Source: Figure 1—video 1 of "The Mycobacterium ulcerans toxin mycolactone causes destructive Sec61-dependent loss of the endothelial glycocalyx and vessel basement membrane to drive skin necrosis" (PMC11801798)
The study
The authors expose primary human endothelial cells to mycolactone, the toxin made by the bacterium that causes Buruli ulcer. Mycolactone was already known to block the Sec61 translocon, through which many secreted and membrane proteins enter the endoplasmic reticulum. They study what this does to the cells, using imaging, proteomics and a mouse infection model.

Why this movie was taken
It follows live human dermal microvascular endothelial cells (HDMECs) in static culture with 10 ng/mL mycolactone. A separate movie shows the solvent (DMSO) control; it is not seen here. Single greyscale panel from a zenCELL Owl incubator microscope; no fluorescent marker is described. One image every 30 min for 48 h. Printed clock at lower right runs from 00min to 1d:24h:00min, read here as 48 h. A ruler at lower left is marked from 0 to 600 µm. The first frame is darker and lower in contrast than the last.

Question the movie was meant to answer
What happens to the appearance and behaviour of the cells during exposure to the toxin, and when?

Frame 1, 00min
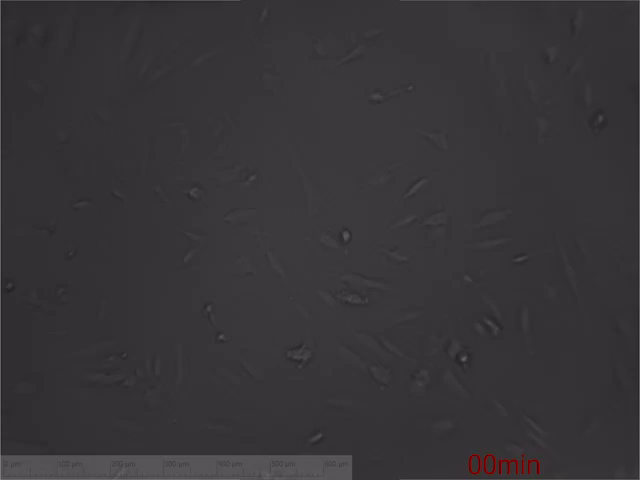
Dermal microvascular endothelial cells normally line the skin's smallest vessels as a thin, flat sheet. Integrins anchor them to a basement membrane they largely secrete themselves, junction proteins such as VE-cadherin join neighbours, and a sugar-rich glycocalyx coats the surface. Most of these proteins enter the ER through Sec61, so mycolactone should stop their replacement without removing copies already in place. If so, any change should come with a delay, as existing proteins turn over at their own rates. The movie can show the resulting shape, movement and attachment, but not the proteins themselves.

At the start, most cells are attached and spread. They are spindle-shaped or tapered, many roughly 50–100 µm long, and so thin that they barely stand out in this unlabelled image; the low contrast probably hides the flattest ones. The culture looks subconfluent, with apparent gaps and only local groups of aligned cells, so it is not an intact barrier. A few compact, refractile cells are rounded, and some bodies are linked by thin strands. These could be dividing, retracting, poorly attached or dying cells; one frame cannot tell. Because they are present at time zero, they serve as the baseline and are unlikely to be a toxin effect.

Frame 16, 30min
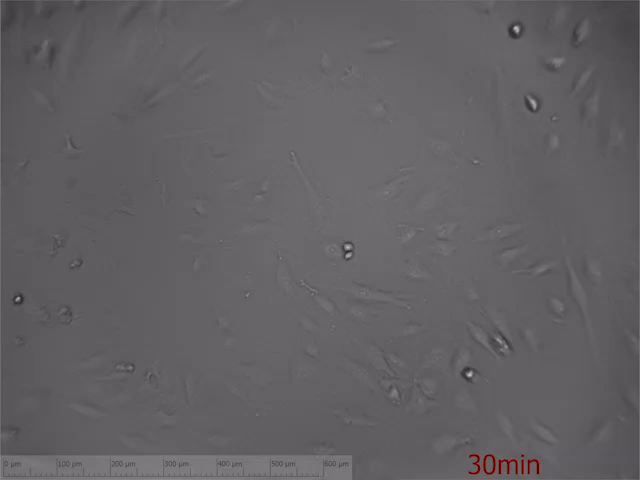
The endothelial cells are still adherent and remodelling their shapes, with no collective retraction half an hour into exposure. Many remain spread and tapered with long processes. Nuclei now stand out in some flat cells because focus and contrast have improved, so this is not evidence of further spreading. Several neighbouring cells are offset in the same direction, suggesting the field shifted, so not all displacement is crawling.

Near the centre, the single rounded cell beside a flat neighbour has become two tightly apposed, refractile bodies. This is most likely cytokinesis, in which an actomyosin ring pinches a mitotic cell in two, though no chromosomes are visible and fragmentation or a second cell arriving is possible. It makes division the best reading for at least this one of the rounded cells seen at the start. Compact cells elsewhere, including new ones in a peripheral group, could be mitotic or loosely attached. The persisting spread is consistent with pre-existing adhesion proteins still holding.

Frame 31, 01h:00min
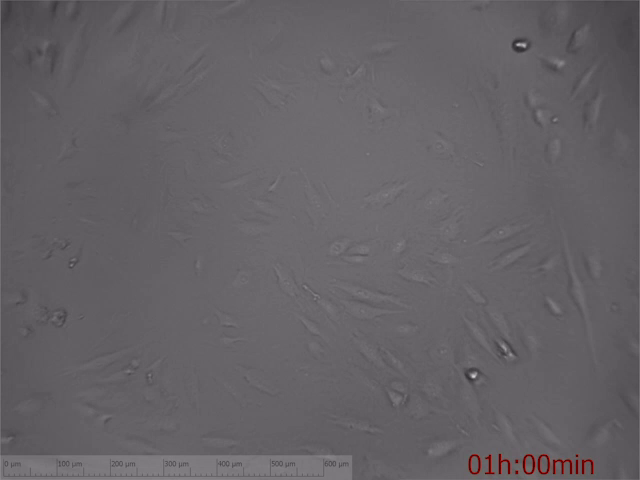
The endothelial cells are still dividing and re-attaching one hour into mycolactone. Near the centre, the two refractile bodies have flattened into a pair of slim, parallel cells beside the same flat neighbour. That strengthens the cytokinesis reading and argues against fragmentation: daughters normally respread as integrins re-engage the matrix and actin pushes their edges outward. In the peripheral group, a compact, refractile cell has given way to two adjoining, flatter bodies, probably a second division, although its midpoint was not caught.

Respreading within 30 minutes shows that these cells still have working adhesion and cytoskeletal machinery, probably using surface proteins made before any Sec61 block took effect. It does not show that the block is absent. Elsewhere cells remain tapered and attached, with no general retraction; the finer outlines partly reflect better focus. A few rounded cells and ragged clusters persist, and their fate is unresolved.

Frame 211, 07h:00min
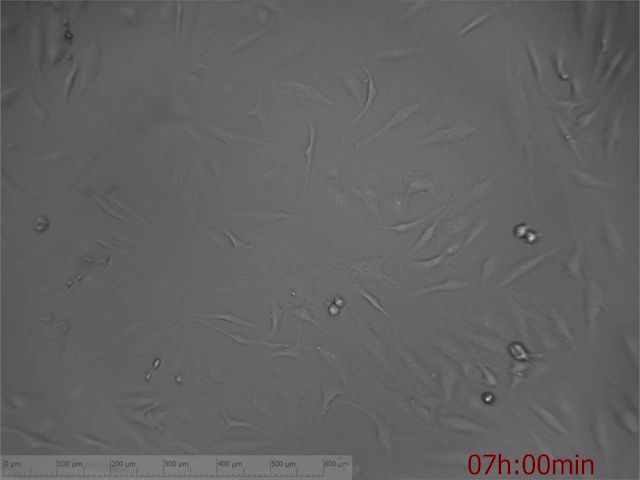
The endothelial cells keep cycling and moving through the first seven hours, so mycolactone has not yet stopped division or detached the layer. Single cells round up at scattered sites and are gone or replaced within about an hour. One near the lower edge became a tight doublet by 5 h, then flatter, tapered cells by 6 h. Two fresh doublets, one central and one further right, are probably newly divided daughters. Cells already past the G2 checkpoint could finish mitosis with existing proteins, so this does not rule out a Sec61 block.

The round cell and ragged refractile body at lower right persist throughout, far longer than a normal mitosis, so they are more likely dead or poorly attached.

More central cells now look slender and sharply outlined, some curved or with long thin tails. This could be early loss of spread area as adhesion proteins dwindle, but migration, respreading daughters and better contrast could also explain it. Most cells remain attached.

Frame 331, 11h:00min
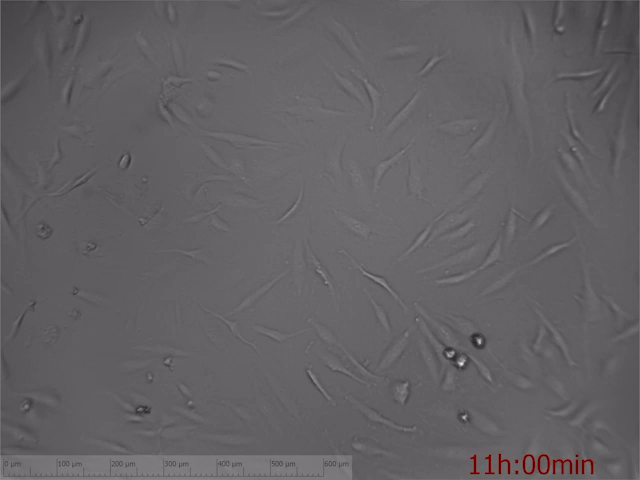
The endothelial cells still divide and respread, but more of them now look slim and separate. Both doublets from 7 h lost their refractile form within 30 minutes, so those daughters could still use their adhesion machinery. Three more doublets, at 8, 8.5 and 10.5 h, were each gone by the next image.

Blebbing also begins. Left of centre, a cell is a knobbly cluster at 9 h, is no longer visible in that form 30 minutes later, and a cell at that site is granular again by 10–10.5 h. Contractile actomyosin can push membrane off the cortex in living cells, so this is not evidence of death.

At lower right, the old ragged body becomes a dark, round one and shifts about 70 µm between 9 and 10 h, probably dragged by the spindles beside it. The smaller long-rounded cell is drawn in too and is probably one of the bright pair at 11 h. A cell that shrank at 7.5 h stays compact, too long for mitosis.

More central cells are narrow, sharply edged spindles, at contrast similar to 7 h. Lost spread area is plausible if Sec61-dependent matrix and adhesion proteins are running down, but migration remains possible. Most cells stay attached.

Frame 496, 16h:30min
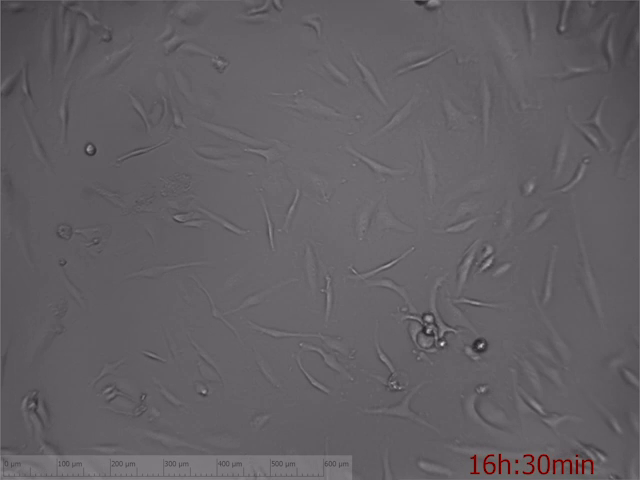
The endothelial cells are losing their local order, and rounding no longer leads visibly to division. The aligned group right of centre has broken into shorter, separate spindles, some bent or trailing thin tails. Weakening junctions and matrix adhesions as Sec61-dependent proteins run down would fit, but migration could also disperse a sparse culture. After 10.5 h no rounded cell splits into a clean pair as so many did before, suggesting fewer cells now reach mitosis.

The bright pair at lower right elongates by 12 h, and the long-rounded cell is no longer separate. Either it respread after many hours, or a neighbour covered it. The neighbourhood then contracts into a knot with round bodies and thin retraction strands by 16.5 h.

The compact cell to the left of that knot flattens at 12 h, blebs by 12.5 h, is a dense body by 14 h and is granular from 16 h, without daughters. At upper left another cell stays a rosette of blebs at 14–15 h. Death is possible, but dermal microvascular endothelial cells lost no significant viability over 48 h at a similar dose (PMC4504485). A fresh round cell at left may be entering division.

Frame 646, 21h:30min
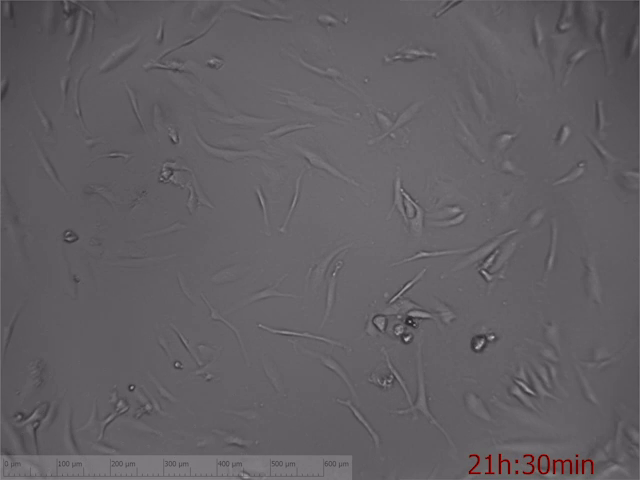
At 21.5 hours the endothelial cells still contract and elongate again, but the layer is not returning to broad, flat cells. Above the knot, a cell that had been compact and partly granular since 15 h is a slim spindle by 19.5 h. Four hours of contraction with no pair of daughters is too slow for ordinary mitosis, so this is better read as delayed recovery of attachment. Right of centre, another cell rounded at the end of a thin process by 19 h; within 30 minutes flatter bodies replaced it.

The knot also loosened from 19 h into tapered cells around dense bodies, so the lost attachment in my last note was not final for all its members. At lower right, a tangled group splayed into narrow, parallel spindles, so some local alignment can re-form. Actomyosin and adhesion still work, though lingering slenderness would fit dwindling Sec61-dependent matrix and adhesion proteins.

The dark round cell beside the knot never respread and gathered smaller bodies against itself, suggesting a corpse. The fresh round cell at left vanished by 17 h without a visible doublet, leaving division or detachment possible.

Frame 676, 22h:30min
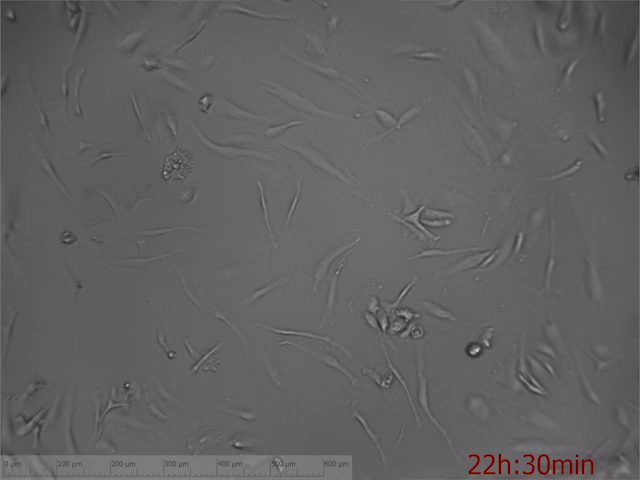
Blebbing, seen until now in scattered single cells, takes over a whole cluster while neighbours still reshape and re-attach, so responses are diverging within one culture. Upper left of centre, a ragged cell with trailing processes contracts by 22 h and gives way to a tight cluster of small, granular blebs by 22.5 h, with a smooth round body below. Blebs form when contractile actomyosin pushes membrane off a weakened cortex. Apoptosis could look like this, but detachment or reversible blebbing could too, and in dermal microvascular endothelial cells given a similar dose late apoptosis became significant only on day 3 (PMC4504485). One frame cannot show whether it recovers. A fainter granular patch at lower left may be similar.

Above the knot, a small refractile body present at 22 h is replaced by a narrow spindle within 30 minutes, so rounding is still reversible there. The knot re-compacts around rounded bodies. One small body beside the presumed corpse elongates, so it may be a live cell rather than debris. Slim, attached spindles remain the majority.

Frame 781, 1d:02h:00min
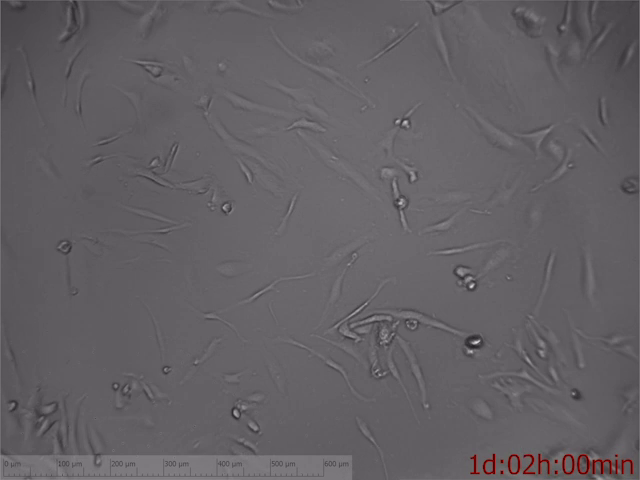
The endothelial cells keep cycling between contraction and re-extension past 24 hours, but recovery is becoming incomplete. The blebbing cluster upper left of centre stayed granular until 24 h, then gave way to ragged, slender cells by 25 h. That weakens the case for apoptosis: its blebbing was probably at least partly reversible, although neighbours could have moved in as it broke up.

Right of centre, two slim members of an aligned bundle round up about 45 µm apart by 23.5 h, are slim again at 24 h, and by 25.5–26 h sit together as compact, refractile bodies. Two slim cells already lay there at 22.5 h, so repeated loss and regain of attachment explains this better than division. At the lower edge, two round bodies meet at 24 h but neither arises from a visible split. Shrinking reserves of Sec61-dependent adhesion and matrix proteins could explain such unstable grip.

The knot unpacked into long cells, one reaching the presumed corpse. Elsewhere, some bodies sit rounded on thin processes, suggesting partial retraction with remaining anchorage. Most cells are still attached, including a few broader ones at upper right.

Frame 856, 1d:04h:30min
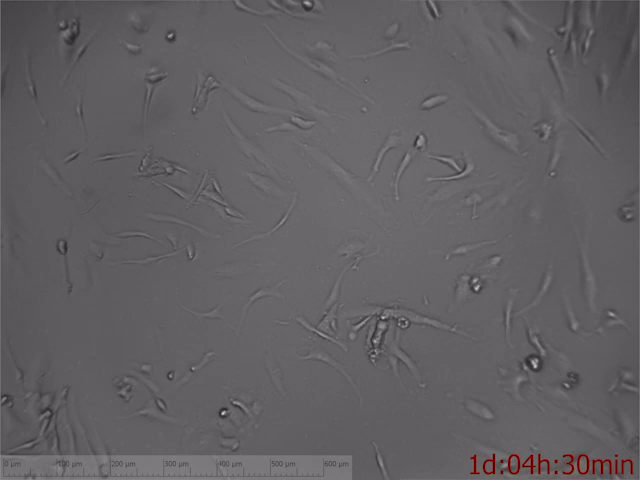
The endothelial cells still recover from rounding in places, but the lower-right group is losing its alignment and cohesion. Just right of centre, cells that stood rounded on thin processes at 26 h became separate spindles by 27.5 h, and one now has a compact, refractile end. The compact pair between them and the presumed corpse did not recover in the same way: it packed into one refractile mass at 26.5 h, and from 27 h two small refractile bodies sit on a thin, granular cell, so attachment there is only partial.

The presumed corpse left the long cell's tip by 27 h and moved about 110 µm by 28.5 h into the lower-right spindles, which contacted it and then shortened into ragged cells around it. It had stayed put for some 17 hours before, so neighbours probably towed it by actomyosin traction, though a living, poorly attached cell or uptake by a neighbour remains possible.

At upper right, a branched cell compacted between 27.5 and 28 h and is now ragged, with no clear daughters; dark, rounded bodies also appeared at upper left. Such retraction fits dwindling Sec61-dependent adhesion proteins, but death could explain individual cases. Most cells remain attached.

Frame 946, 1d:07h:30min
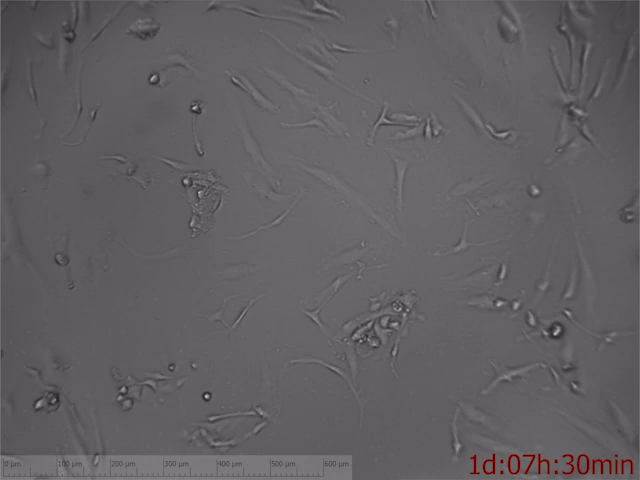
The endothelial cells are pulling together into separate clumps, as if contraction and contact with neighbours now outcompete grip on the matrix. Left of centre, spindles gave rise to two refractile bodies by 30 h and then, over an hour, crumpled into a granular clump. The knot shed its long arm and re-compacted around rounded bodies, and spindles at upper right converged on a compact hub. Dwindling Sec61-dependent matrix and adhesion proteins could tip that balance, though division, death or ordinary clustering may contribute.

Recovery has not ended. Beside the presumed corpse, which moved another 75 µm or so with attached neighbours, a ragged cell stretched into a spindle. Nearby, a slim cell was replaced by a blebbing rosette at 31 h and a smooth, slim body by 31.5 h, so blebbing can be brief.

At upper left, a cell has stayed rounded for about 1.5–2 h, now tethered by a thin process, which suggests stalled retraction. Long, flat cells persist centrally, so loss of spreading is uneven.

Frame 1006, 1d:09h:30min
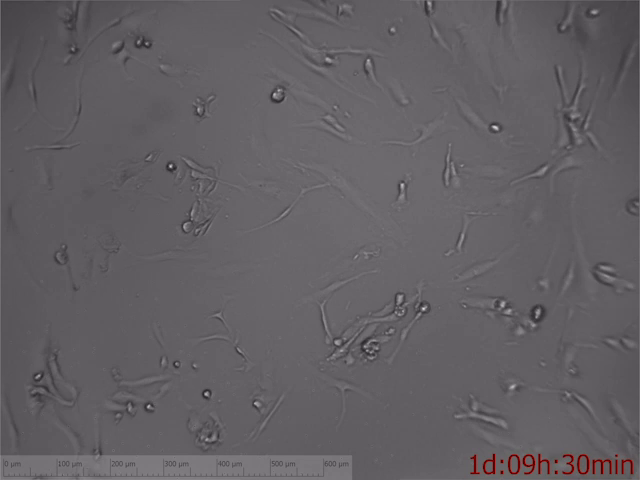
The endothelial cells are switching between contraction and re-extension, so the clumping I described at 31.5 h is not a steady one-way process. The clump left of centre loosens into slim cells with rounded bodies among them, while the upper-right hub stays compact. Right of centre, one spindle appears to contract by 32 h, re-extend by 32.5 h and contract again by 33.5 h, as expected if actomyosin pull and matrix grip are closely matched. Dwindling Sec61-dependent adhesion and matrix proteins could explain such weak grip.

Some losses are abrupt. A branched cell at lower right is replaced by a round body within 30 minutes; by 33.5 h a small body with a thin process lies there, and mitosis remains possible. At lower centre, a loop of elongated cells breaks up, leaving a granular, blebbing clump and a separate spindle.

The tethered cell at upper left puts out short processes at 33.5 h, so its retraction was not final. Long, flat cells persist centrally.

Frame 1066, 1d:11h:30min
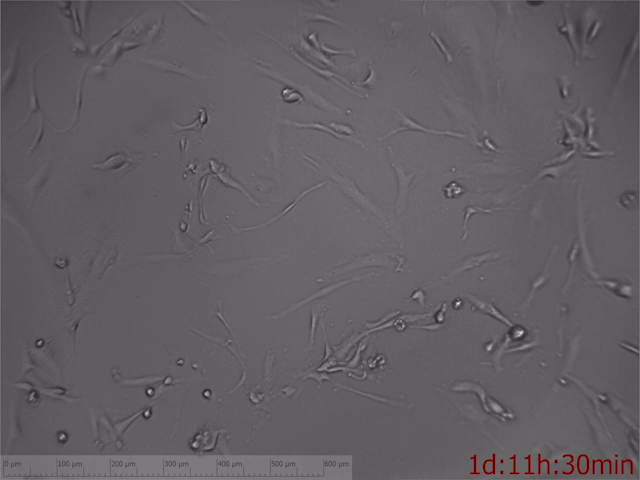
The endothelial cells still move both ways between contraction and spreading at 35.5 hours, so many apparent failures remain recoverable. Right of centre, one compact cell flattens into a broad triangular cell by 34 h and stays spread. Nearby, a slim pair contracts in steps and is replaced by a blebbing rosette at 35.5 h. Actomyosin and some adhesion evidently still work. Uneven depletion of Sec61-dependent adhesion and matrix proteins could explain the different outcomes, although the rosette could be dying or dividing.

Around the presumed corpse, clumped cells re-extend by 34.5 h. One then touches it by 35 h, and by 35.5 h several spindles converge on it, consistent with the towing I proposed. The knot also stretches into a chain toward them, leaving a granular body alongside.

The upper-right hub instead stays compact as its long arms shorten, suggesting continued retraction. Long, flat cells persist centrally, with no mass detachment.

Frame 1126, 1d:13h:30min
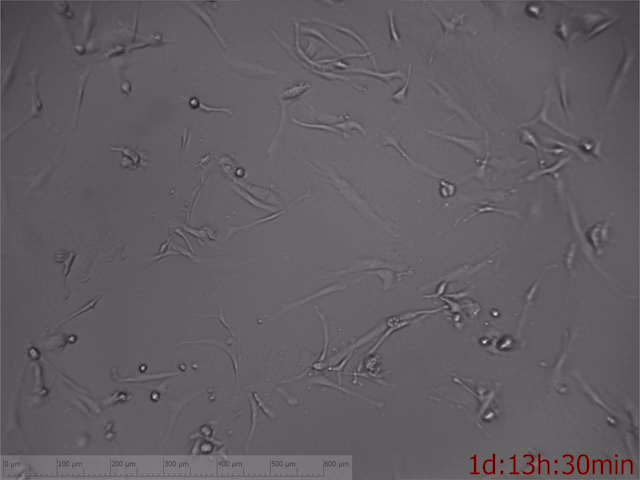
The endothelial cells still keep contractile force and some matrix grip at 37.5 hours, but they hold an extended shape only briefly. Beside the presumed corpse, a cell stretches into a long, thick strand by 37 h, and within 30 minutes a crumpled clump has replaced it at the end of the knot's chain. Recoil that fast suggests actomyosin pulling against anchors that gave way, as dwindling Sec61-dependent adhesion and matrix proteins could cause; the corpse is left behind.

The rosette right of centre partly flattens into a granular patch, then compacts again by 37.5 h with no clear daughters, favouring stalled spreading over division. A flat cell at left turns granular by 36 h and stays ragged.

Others recover: the top-centre clump unfolds into a loop of long cells. The upper-right hub also loosens into spindles around a rounded body, so its retraction was not continuing as I suggested. Long, flat central cells persist.

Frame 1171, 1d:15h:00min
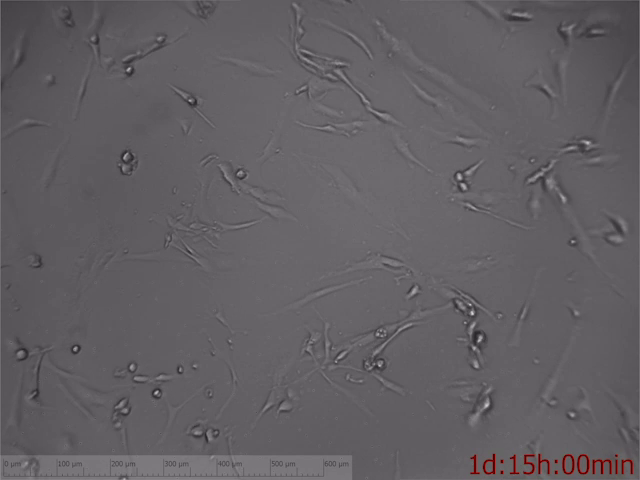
The endothelial cells can still pull on one another and re-extend at 39 hours, but many stay thin or compact. Within 30 minutes, ragged cells bridge the gap between the knot's chain and the presumed corpse, which shifts about 60 µm toward the chain; by 39 h, slim bodies align around it. My note that the corpse was left behind described only a brief separation, and renewed contact supports towing.

The top-centre loop collapses by 38.5 h into a narrow, crooked strand, probably because actomyosin tension draws loosely anchored cells together. Dwindling Sec61-dependent matrix and adhesion proteins could favour this, though migration might suffice. Right of centre, a compact cell flattens by 38 h, but refractile bodies occupy that site by 39 h.

At upper left, straight processes extend from both sides of a rounded cell by 38.5 h, but its body stays round, so reaching out does not restore spreading. A long, flat cell does appear at top centre-right. The ragged cell at left instead rounds up and becomes a compact doublet, leaving division or fragmentation unresolved.

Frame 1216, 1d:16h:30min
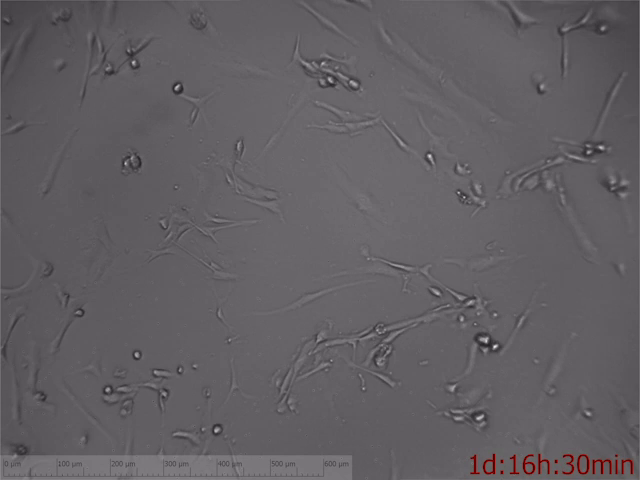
The endothelial cells still generate traction and re-extend at 40.5 hours, but some are organising into cords along neighbours while others round up. Ragged cells from the knot's chain line up by 40 h into a nearly continuous cord about 300 µm long, reaching close to the presumed corpse. Cell-cell contact and actomyosin tension therefore still work locally; leaning on neighbours may partly offset a poorer matrix as Sec61-dependent proteins dwindle, though ordinary migration could align them. Below the corpse, a cell rounded at its tip at 40 h has a flattened foot by 40.5 h.

The top-centre strand instead breaks up and shortens into a clump with rounded bodies. Right of centre, refractile bodies elongate at 39.5 h, then re-round, leaving a granular, beaded body that suggests blebbing or fragmentation. At upper left, the round body now sits at the end of a branched, flatter part, so its extension still has not flattened it.

The compact doublet at left turns granular without respreading, favouring fragmentation over division. Long, flat central cells persist.

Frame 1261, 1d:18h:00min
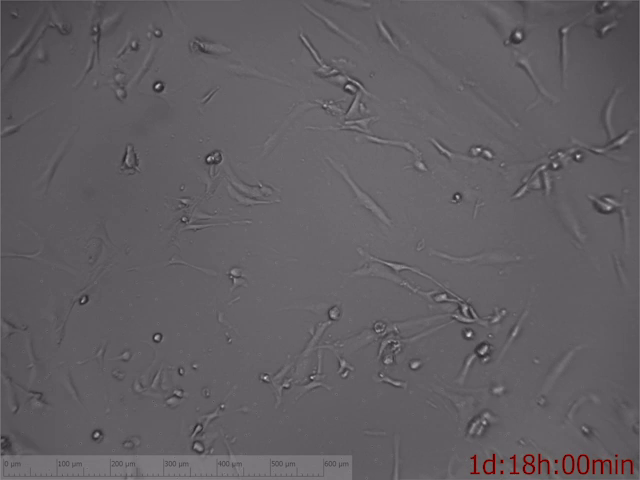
The endothelial cells still contract and re-extend at 42 hours, but their cell-cell alignments are short-lived. The long cord holds at 41 h, and by 41.5 h its left half has split into short, branched cells, leaving thin strands toward the presumed corpse. Leaning on neighbours therefore gave only brief support, as expected if actomyosin pull exceeds junctions and matrix grip that Sec61-dependent proteins no longer renew, though ordinary rearrangement could do the same.

I should qualify my repeated note that long, flat central cells persist: the one above the cord shortens abruptly by 41.5 h, and a rounded body with a faint tail lies there at 42 h. Another, near the centre, becomes a narrower, sharper spindle.

Right of centre, the beaded body shrinks to a dense remnant, favouring death. The upper-right hub narrows into slim cells studded with round bodies. Recovery continues elsewhere: the top-centre clump re-extends into a crooked chain, and a rounded cell above the corpse tapers again.

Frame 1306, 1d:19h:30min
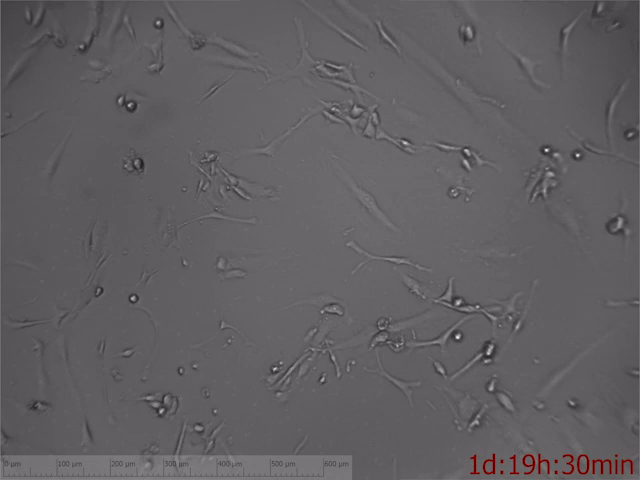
The endothelial cells are still trading extension for contraction at 43.5 hours, and cell-cell alignments keep re-forming. Top-centre cells connect by 43 h into a loose chain of slim bodies, so traction and contact still operate there. Beside the presumed corpse, a granular clump gives way to a branched, extended cell, while a straight spindle stays tethered to the corpse.

Elsewhere extension fails quickly. The compact body at left stretches ragged processes at 42.5–43 h, then becomes a blebbed cluster within 30 minutes. That brief re-extension makes my fragmentation reading premature, though it may be dying now. The upper-right hub crumples as round bodies separate from it. Such imbalance fits actomyosin outpulling adhesion and matrix proteins no longer renewed through Sec61, but the movie cannot show those proteins.

The central spindle I described as narrowing is broader and flatter again, with its nuclear region visible, so it was not steadily losing spread.

